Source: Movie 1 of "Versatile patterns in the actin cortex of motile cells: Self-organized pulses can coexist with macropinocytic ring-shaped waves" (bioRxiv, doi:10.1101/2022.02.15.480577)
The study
The authors combine a mathematical model of actin dynamics, in which total actin is conserved, with live-cell imaging of the social amoeba Dictyostelium discoideum. They ask which kinds of dynamic actin pattern the cell cortex can support. Some of their recordings use giant cells made by electric-pulse-induced fusion.

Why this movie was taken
Cortical actin has mostly been described in axenic cells, which feed on liquid medium. Here the axenic lab strain AX2 was instead cultured together with bacteria, a condition that strongly enhances pseudopod-driven motility. From its place in the text, this movie appears to show cells before the size increase, not fused giant cells, but this is not stated outright. It is a single-panel fluorescence recording of 200 frames. Green is taken to report filamentous actin; the exact probe is not named in the available text. Frame interval, scale and focal plane are not given, though the study looks at the substrate-attached bottom cortex.

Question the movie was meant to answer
How is actin organised in the cortex of cells grown on bacteria, and how does it change over time?

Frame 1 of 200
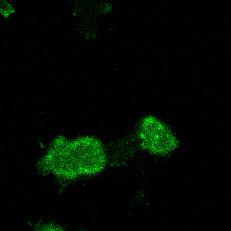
These Dictyostelium amoebae crawl by means of a cortex, a thin actin network under the membrane. In other work, Ras and PI3K signalling drives Arp2/3 to branch new filaments where a pseudopod pushes out, while myosin II contracts the rear and sides. Actin foci also mark adhesion points and sites of endocytosis on the ventral face. Filaments turn over within seconds and draw on a limited monomer pool, so a patch growing in one place can starve others. Feeding on bacteria favours pseudopods, and the movie asks what pattern the actin then takes: scattered spots, one dominant front, or travelling waves.

At the start, no single front dominates. Two compact zones are dense in filamentous actin, each a grainy meshwork with modest enrichment along parts of its margin. A faint strip of cortex, well above background, joins them, so they may be two actin-dense patches on the ventral face of one large amoeba, although touching cells would look similar. The smaller zone has several discrete foci, possibly adhesion or endocytic sites. The larger one is lobed, which suggests several protrusions. Thin spikes at some edges are probably filopodia or retraction fibres. The other faint amoebae nearby probably express less probe or touch the substrate less closely. One frame cannot tell which lobes are advancing.

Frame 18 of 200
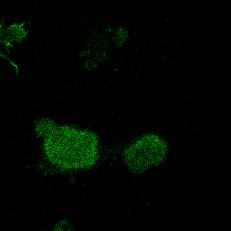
The two actin-dense zones remodel without settling on a lasting front, while faint cortex still joins them. The smaller zone first draws in to a compact, rounded patch, losing about 40% of its area by frame 9, then spreads again, mostly away from its original upper end. Its foci disappear, leaving a more even meshwork. An unrelated cell at the field's edge also dims, so part of the fading is focus, but the small zone ends dimmer relative to the large one too. Net filament loss or looser substrate contact would explain that part.

At its free end the larger zone pushes out a lobe at frames 3–4 that soon dims, and by 7–9 a sharp boundary has formed behind it, leaving an actin-poor flap. Filaments were probably lost there while the membrane stayed attached. The zone loses its cleft by frame 15, then extends a new lobe at its upper left by 18. An actin-rich patch at its lower right corner lasts several frames but fades without an obvious advance, so local enrichment need not mean steady protrusion.

The amoeba entering at upper left carries long, actin-rich spikes, probably filopodia, although the kinked one may now be a retraction fibre. No travelling wave is evident.

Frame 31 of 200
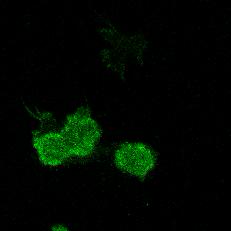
The larger actin-dense zone keeps swapping protrusions rather than committing to a front. Its upper-left lobe thins out within a couple of frames, leaving dim, actin-containing strands that persist to frame 31, probably retraction fibres still anchored to the substrate. A small new lobe appears along the top by frame 25. From frame 29 a cleft deepens, and by frame 31 two rounded domains are joined at a waist, each with actin-enriched stretches of rim. One zone beginning to split, two touching cells or late division would all look like this at first. The faint strip running to the smaller zone is weaker but still traceable, which keeps a single shared body possible.

The smaller zone rounds up while creeping toward its neighbour, and ends with a small pointed projection on its lower edge. The faint upper amoeba splays into several arms, as expected when pseudopods compete.

Separate cells all dim around frames 27–30 and brighten at 31, so a focus or exposure change is likelier than synchronized polymerization. No travelling wave is evident.

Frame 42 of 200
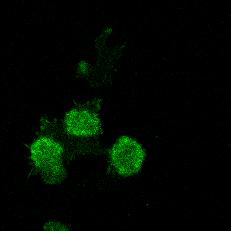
The larger actin-dense zone splits in two: its waist narrows through frame 38 and a gap is clear by frame 40. Dim cortex spans the new gap, and by 42 it reaches across the space between all three zones. Filaments were therefore probably lost locally within one ventral surface, rather than two cells crawling apart. Touching cells with thin, poorly labelled margins, or the final stage of division, are not excluded without a membrane or nuclear marker.

The lower-left zone pushes out a broad lobe from its lower side, pointing away from the other zone by frame 42. The lobe is dimmer than the zone behind it, so protrusion here does not require a strikingly actin-rich front. Dim, spiky material above and beside the zones is probably the margin of the shared actin-poor cortex, with some retraction fibres.

The faint upper amoeba extends downward and gathers actin into a compact patch on its left by frame 42, possibly a new pseudopod, with a smaller focus at its upper tip. No travelling wave is evident.

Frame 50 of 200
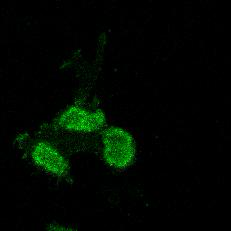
The zones keep replacing protrusions, and a lobe lasts only a few frames. The lower-left zone withdraws its broad lower lobe by frame 45, leaving thin spikes that are probably retraction fibres, and from frame 46 the zone itself begins to shrink. The upper zone grows and widens to frame 48, carries an actin-rich band along its top at frame 47, then bulges on its right by frame 49. The right-hand zone moves up and left, closing more than half the gap to that bulge, with its rim brighter than its interior.

In the faint upper amoeba, the compact actin patch opens into a dim, hollow outline at frames 45–46, then becomes angular strands. Actin may be shifting from the patch to the edge of a spreading lobe, or a cup may be opening; one brief ring does not establish a travelling wave. This cell also extends down to the upper zone, trailing a thin arm.

Dim cortex persists between the zones as one continuous sheet, which fits three dense patches carried by one body. Actin-rich material spreads left beyond the lower-left zone, probably the protruding margin of that body, though a poorly labelled neighbour remains possible.

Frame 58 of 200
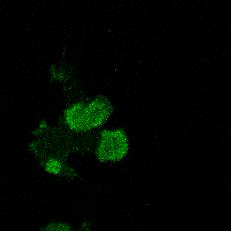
The amoeba's lower-left patch behaves as an actin-rich zone within a larger, dim body, not as a whole cell. From frames 50 to 58 it contracts from both ends to a small, still bright spot, while dim cortex with spiky margins persists around it and continues between the other zones. Actin disassembly at the zone's edges would explain this; a separate cell peeling off its neighbour remains possible but less likely.

Until about frame 55 the other two zones shrink as well, so summed dense area falls by roughly a third from its value near frame 49, and only then do the upper and, slightly, the right-hand zone regrow. A simple hand-over of actin from one zone to another cannot account for that joint loss; filaments may return to the monomer pool first, or a shared inhibitor or contact change may act on all three.

The upper zone brightens at both upper corners by frame 55, then advances only from the right one, leaving a notch; one corner probably outcompeted the other. The right-hand zone narrows and becomes squarer, and the gap between them opens slightly, then closes again by 58.

In the faint upper amoeba, the long arm retracts by frame 53 and an actin patch re-forms on the left by frame 57.

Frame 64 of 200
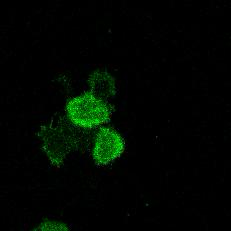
The lower-left actin zone dissolves while the amoeba carrying it stays attached: its bright spot shrinks at frame 60, blends into dim cortex by 61, and leaves only a slightly enriched tip. This supports a transient actin-rich state of the cortex, with net disassembly, over a separate cell leaving; a neighbour lifting off the substrate is still possible. The dim cortex then draws in its left margin, keeping actin in spiky edge foci.

The upper zone's right corner pushes upward from frame 59 but dims as it advances. By 62 a sharp boundary separates it from the bright zone, and by 63–64 it is a hollow, actin-rimmed lobe, perhaps a spreading protrusion, an opening cup, or a poorly labelled cell emerging from contact. The bright zone rounds up behind it, its rim increasingly enriched.

The right-hand zone briefly points a corner toward this one, then loses it. Both gain a little area as the lower-left zone vanishes, so summed dense area barely changes from frame 58 to 64, as exchange through a shared pool would predict but does not prove. All zones brighten at 61–64, but so does an unrelated cell at the field's edge, so that rise is probably focus and not actin gain. In the faint upper amoeba, the re-formed patch disperses to fragments.

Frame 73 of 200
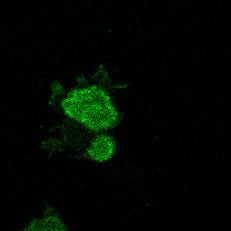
The upper actin-rich zone stops rounding and expands, pushing out a left and a top corner at frame 69. The left corner widens into a lobe by 71 but is dimmer than the main zone. By 73 only thin, dim fragments remain there, outside a smooth, sharply bounded zone that is now about half as large again as at 64. This resembles the earlier right-corner sequence: protrusion, dimming, then a sharp boundary. Repetition makes a cell emerging from contact less likely and favours actin-dense cortex with a defined edge, beyond which filaments are sparse. The earlier hollow lobe collapses by 67–69 into a spiky remnant with a thin lateral process, probably a retraction fibre, which argues against a sustained spreading front.

The right-hand zone shrinks steadily to a small, rounded patch while the upper one grows. Dim cortex touches both, so competition for a shared actin pool would fit, although changing substrate contact could contribute. The left margin of that dim cortex withdraws its lower tip, then shows a weak patch by 73. The faint upper amoeba fades from view beside the zone by about 67, so that patch could also belong to it rather than to the body carrying the zones.

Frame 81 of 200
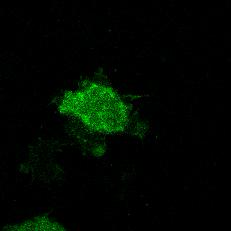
The actin-rich zone below the upper one is now collapsing as the earlier lower-left zone did: its edges close in while its centre stays bright through frame 80, and by 81 only a dim spot remains within faint cortex. Shrinkage from a sharp rim, with dimming last, fits net disassembly at the boundary of an actin-dense state. A rounded cell peeling off the substrate would also lose its footprint from the edges inward.

Meanwhile the upper zone grows. Its right side advances as a dimmer fringe at frames 76–78, then a smooth boundary re-forms by 80, leaving a faint patch outside. Weak protrusions again seem to be cut off from the dense cortex. The left end becomes a pointed, actin-rich lobe by 81. Opposite size changes still suit a shared actin pool, but common cytoplasm is unproven.

At the far left, an actin-poor, spiky piece draws away from the dim cortex by frames 76–77 and spreads a broad lobe, though it nearly touches again at 81. It may be the faint amoeba that earlier lay against the group, or a fragment pulling free. Either way, it extends without becoming a dense zone.

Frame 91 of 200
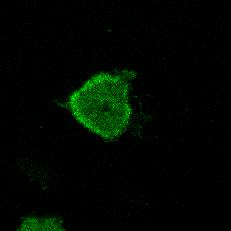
The amoeba now gathers its ventral actin into one dominant zone and begins to reshape it from a filled patch toward a rimmed one. The last spot of the lower zone blends into dim cortex by frame 83, and that cortex withdraws by 88, so three zones have given way to one. Such coarsening is expected if they competed for a shared actin pool, but detachment of neighbouring cells is not ruled out.

The zone's left lobe and top corner are separated by a notch at 84–86, which fills by 89. Here growth joins two lobes instead of cutting one off. From 88 the rim strengthens, especially on the left and lower left, while the interior thins. New filaments probably assemble at the advancing boundary as disassembly catches up behind it. A small actin-poor hole at 91 could be the start of a ring, but a vacuole or local lifting from the substrate would look similar.

A dimmer flap protrudes at the upper right by 91. The separate dim amoeba's lobe shrinks and fades.

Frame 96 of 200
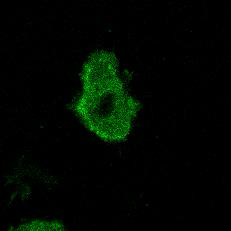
The actin-dense zone is now opening from within while it still grows outward. The small gap seen at frame 91 widens in every frame and is a clear oval hole by 96, so it is a sustained loss of ventral filaments rather than flicker. Disassembly in the oldest, central cortex, perhaps because the growing zone has drained its monomer supply, would turn a filled patch into a ring. The hole's edge is not visibly enriched, which gives little support to an endocytic cup, but a vacuole or local lifting of the membrane remains possible.

Growth has also become directional: the top corner advances from frame 93 into a broad, blunt lobe, set off by a waist on its left. Unlike most earlier protrusions, it stays filled with actin and continuous with the zone. The left rim peaks near frame 94, then weakens. The flap at the upper right is cut off by 92, leaving a faint remnant, and a new small projection forms on the right by 96. The dim amoeba regains weak, streaky patches.

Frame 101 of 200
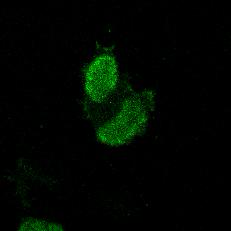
The central clearing has broken through the actin-dense zone and split it in two. The hole widens, opens through the left rim at frame 98, then severs the bridge on the right by 99. The dim cortex between the fragments keeps a faint outline on both sides, so one ventral surface probably still carries both. This favours local filament disassembly over a vacuole or two cells separating, and shows that the earlier coarsening to one zone was not an endpoint.

The fragments then behave differently. The lower one becomes a crescent whose outer right side advances while its inner edge recedes, as expected for assembly in front and disassembly behind: the first good hint here of a short travelling wave segment. The upper one rounds into a compact, slightly brighter oval. Its top lobe, which I thought was staying filled, dims from frame 97 and leaves a spiky remnant, probably retraction fibres. A dim flap also extends beyond the crescent's right side.

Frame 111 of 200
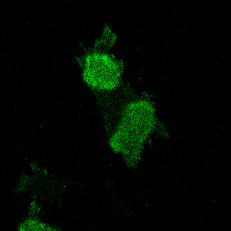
The two actin-dense zones now behave like opposing fronts on a shared, actin-poor body. The lower zone drifts away from the upper one, and the dim cortex between them becomes a narrower, straight-sided bridge, as expected if both ends pull on it. A late stage of division would also stretch a bridge, but the frames show no furrow or nuclei to test this. The lower zone loses its concave inner edge by frames 103–104 and becomes a broad bar, so it still translates but looks less like the thin wave segment I suggested.

The upper zone extends a top lobe by frame 106, which dims by 108–109 and is nearly cut off by 111, leaving a compact, brighter zone. A small gap near its upper left at 109 has filled by 111, so local clearing does not always spread. The lower zone sends out a dimmer tip by 111. A separate bright zone near the dim amoeba repeats the sequence, its pointed extension fading to a fragment, so this cut-off is not peculiar to one cell.

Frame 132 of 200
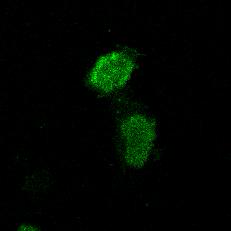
The two actin-dense zones coexist instead of one absorbing the other, each reshaping at its edges while neither becomes a lasting front. A shared actin pool need not produce a single winner quickly; alternatively, the halves may already compete little because the actin-poor bridge is thinning. That bridge narrows and fades but is still traceable at frame 132.

The upper zone rotates its protrusions: a lower-right corner at 115, a left projection at 121 that is cut off by 125, then an upper-right flap that dims by 129 and leaves spikes. Meanwhile its rim strengthens over a thinner interior, most clearly on the left from 125, without opening a hole. Assembly probably stays concentrated at the boundary.

The lower zone turns crescent-shaped at 129, but its concave edge has largely filled by 132, so it sustains no wave. It also shrinks and dims slightly. The gap widens mainly because its upper end recedes while the upper zone stays nearly in place, so "opposing fronts" was too strong. The separate dim amoeba loses its spiky margins and fades.

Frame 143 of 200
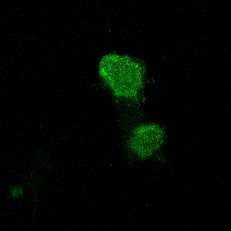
The two actin-dense zones now change in opposite directions: the upper one enlarges while the lower one shrinks from an elongated patch to a small round one. The dim bridge between them persists, with no further clear thinning, so my suggestion that it was thinning and weakening competition loses support. A draw on a shared actin pool would fit, but changing substrate contact could too.

The upper zone also translates sideways. Its left edge recedes steadily while a lower-right lobe advances from frame 137, and a second, upper-right lobe is separated by a notch at 141 that fills by 143. The brightest rim stays on the receding left side, so rim enrichment need not mark net outward assembly, as I proposed; slower turnover or contraction there is possible. The lower zone sends out an actin-poor flap at 136–137, which fades without filling.

The separate dim amoeba stretches into a thin tail, and a compact actin patch appears beside it at 141 and brightens by 143, possibly a newly nucleated zone or a neighbour making contact.

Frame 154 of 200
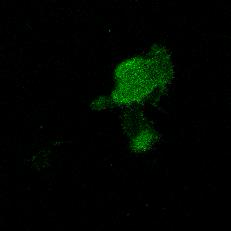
The upper actin-dense zone keeps translating sideways, polarized toward the right, while the lower zone shrinks further. On the trailing left side, the bright rim condenses into one corner by frames 147–149, then weakens by 152 as that edge draws in. The strongest enrichment thus sits where the cortex retreats, supporting compaction or slower turnover there; myosin II may contribute but is not labelled.

Two protrusions then start almost together. A lower-left corner extends from frame 150, but by 154 its neck has dimmed, leaving a nearly isolated tip: the familiar cut-off. At the upper right, a broader, spiky-edged lobe spreads from 150 and still joins the dense zone, with less actin than the main body. Whether it fills or is cut off will show which side wins.

The lower zone becomes a small oval without clearly dimming, again losing area from its edges, while the dim bridge persists. This still suits, but does not prove, a shared actin pool. The compact patch beside the dim amoeba fades by 149, so it did not found a lasting zone.

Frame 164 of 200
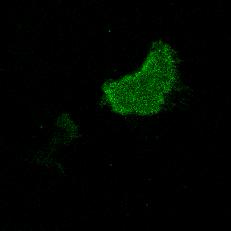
The lower actin-dense zone collapses abruptly, returning the amoeba to one dominant zone. Its bright oval becomes dim cortex by frame 156, but that cortex keeps its outline before withdrawing toward the upper zone and vanishing by 164. Filament loss thus precedes most of the contact loss, favouring net disassembly over peeling of a bright cell. Retraction toward the upper zone also supports one shared body.

Neither protrusion won: the upper-right lobe is reduced to spiky remnants by 156, and the lower-left tip fades. From 159 a new upper-right lobe advances and, unlike them, stays filled and continuous with the zone. The enlarged zone bends into a kidney shape and dims slightly, as if similar actin covered more cortex; a shared pool fits but is unproven.

The left edge now creeps outward with an enriched rim through 162, so I was wrong to tie enrichment mainly to retreat. The separate dim amoeba stretches, then forms a weak, curved patch at its near end by 164.

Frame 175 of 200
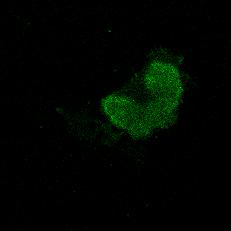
The actin-dense zone is turning into a broad, curved band that moves toward its convex side, which is wave-like behaviour. Its interior thins by frames 166–168 while the upper-left rim is still enriched. That rim then weakens by 171, and a clearing opens through it by 173, making a deep bay by 175. Dim cortex with a faint outer edge still fills the bay, so filaments probably disassembled there before the membrane withdrew. Meanwhile the lower and right edges advance, as expected for assembly in front and disassembly behind. The clearing resembles the one that split the zone near frame 99, but here both arms remain joined. It is the second hint of a travelling segment, and whether it lasts is still open.

The upper-right lobe did not stay filled, as I had suggested: its tip dims from 168, leaving a spiky fringe beyond a smooth boundary. The separate dim amoeba loses its curved patch by 168 and extends toward the zone, nearly reaching its lower left by 175 without becoming actin-dense.

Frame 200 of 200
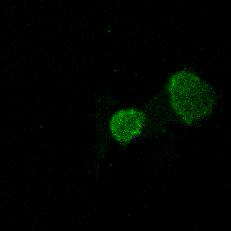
The actin-dense band splits again instead of travelling on as a wave. Its bay deepens into a notch by frame 179, leaving a narrow neck at 183, and the two arms are separate zones by 187. Dim cortex still spans the gap at 200, so filaments were probably lost locally within one ventral surface, as near frame 99. Late division remains untested without nuclei.

The right zone drifts outward, with actin enriched on its trailing left rim. Its upper-right lobe is another cut-off, dim at 187 and reduced to spikes by 192. The lower-left zone contracts from an elongated patch to a compact disc, ending smaller but denser than its neighbour, so zone size and filament density need not rise together. Faint strands on its outer side may be retraction fibres or the dim amoeba.

Over the movie, broad, sharp-edged actin-dense zones repeatedly shrink, reshape and split, with only brief wave-like episodes and no lasting front. Competition for conserved actin fits this but was not measured.

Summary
The ventral cortex of this Dictyostelium body alternates between two states: broad, sharply bounded zones dense in filamentous actin, and dim, actin-poor cortex that often stays attached. In other work on AX2 cells, such dense areas are PIP3-rich and Arp2/3-rich, while myosin II and cortexillin prevail outside (PMC2851664); none of these was labelled here. Two bright zones are already joined by faint cortex at frame 1. The larger splits by frame 40, so three zones probably sit on one dim body. All shrink together near frames 49–55, and two vanish (by 61 and 83), leaving one dominant zone, which becomes rimmed, opens a hole at 91 and splits at 98–99. The lower fragment later shrinks and loses its actin by 156, before its cortex withdraws by 164. The remaining zone curves into a moving band (166–175), then splits again by 187, ending as two zones joined by dim cortex. Meanwhile, side protrusions repeatedly dim and are cut off from the dense cortex.

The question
The movie answers this partly. Cortical actin is organised mainly as a few large, compact, grainy zones with sharp edges, sometimes rim-enriched, within a much dimmer cortex (frames 58, 91, 143, 200). Over time these zones move, change shape, shrink, merge their lobes and split (29–40, 50–83, 91–101, 156–164, 173–187). Wave-like movement is brief (99–101, 166–175), and no front lasts. The pattern is therefore not scattered spots or sustained travelling waves. Zone sizes bear on actin sharing: between frames 133 and 153 the larger zone rose from about 55% to 81% of the dense area while the total varied by only about 3%, as a shared pool would predict. But the total fell by a third when all zones shrank (49–55) and rose by more than half after 157, so exchange alone is not enough. The movie does not settle how many cells share the dim cortex, whether filament mass is conserved, how fast events are, or whether growth on bacteria causes the pattern, because there is no axenic comparison. Overall brightness drifts with focus, so only relative intensities are safe.

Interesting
1. Protrusions often dim behind their tips while a smooth boundary re-forms around the zone (frames 3–9, 59–64, 69–73, 76–80, 150–154). Boundary tension or a local activity threshold between two cortical states could prune weak pseudopods; a bistable cortex has been modelled (PMC2907310). The sequence is clear, the cause a guess. Test: co-image Ras or PIP3 reporters and myosin II, and inhibit Arp2/3.

2. Large zones split through a waist (29–40), an internal hole (91–99) or an edge clearing (173–187). In axenic cells, most new macropinocytic cups also arise by splitting of older ones (PMC5154761). Size-limited stability, perhaps through delayed inhibition or monomer depletion, could explain this. Confidence is moderate for local filament loss, low for mechanism. Test: add membrane and nuclear markers to exclude lifting and division, and compare splitting size in fused giant cells.

3. The brightest rim sometimes marks the retreating side (125–149, 187–200), but not always (155–162). Myosin compaction or slow turnover is possible. Confidence is moderate for the pattern, low for the cause. Test: FRAP of actin at leading and trailing rims, with and without myosin II.

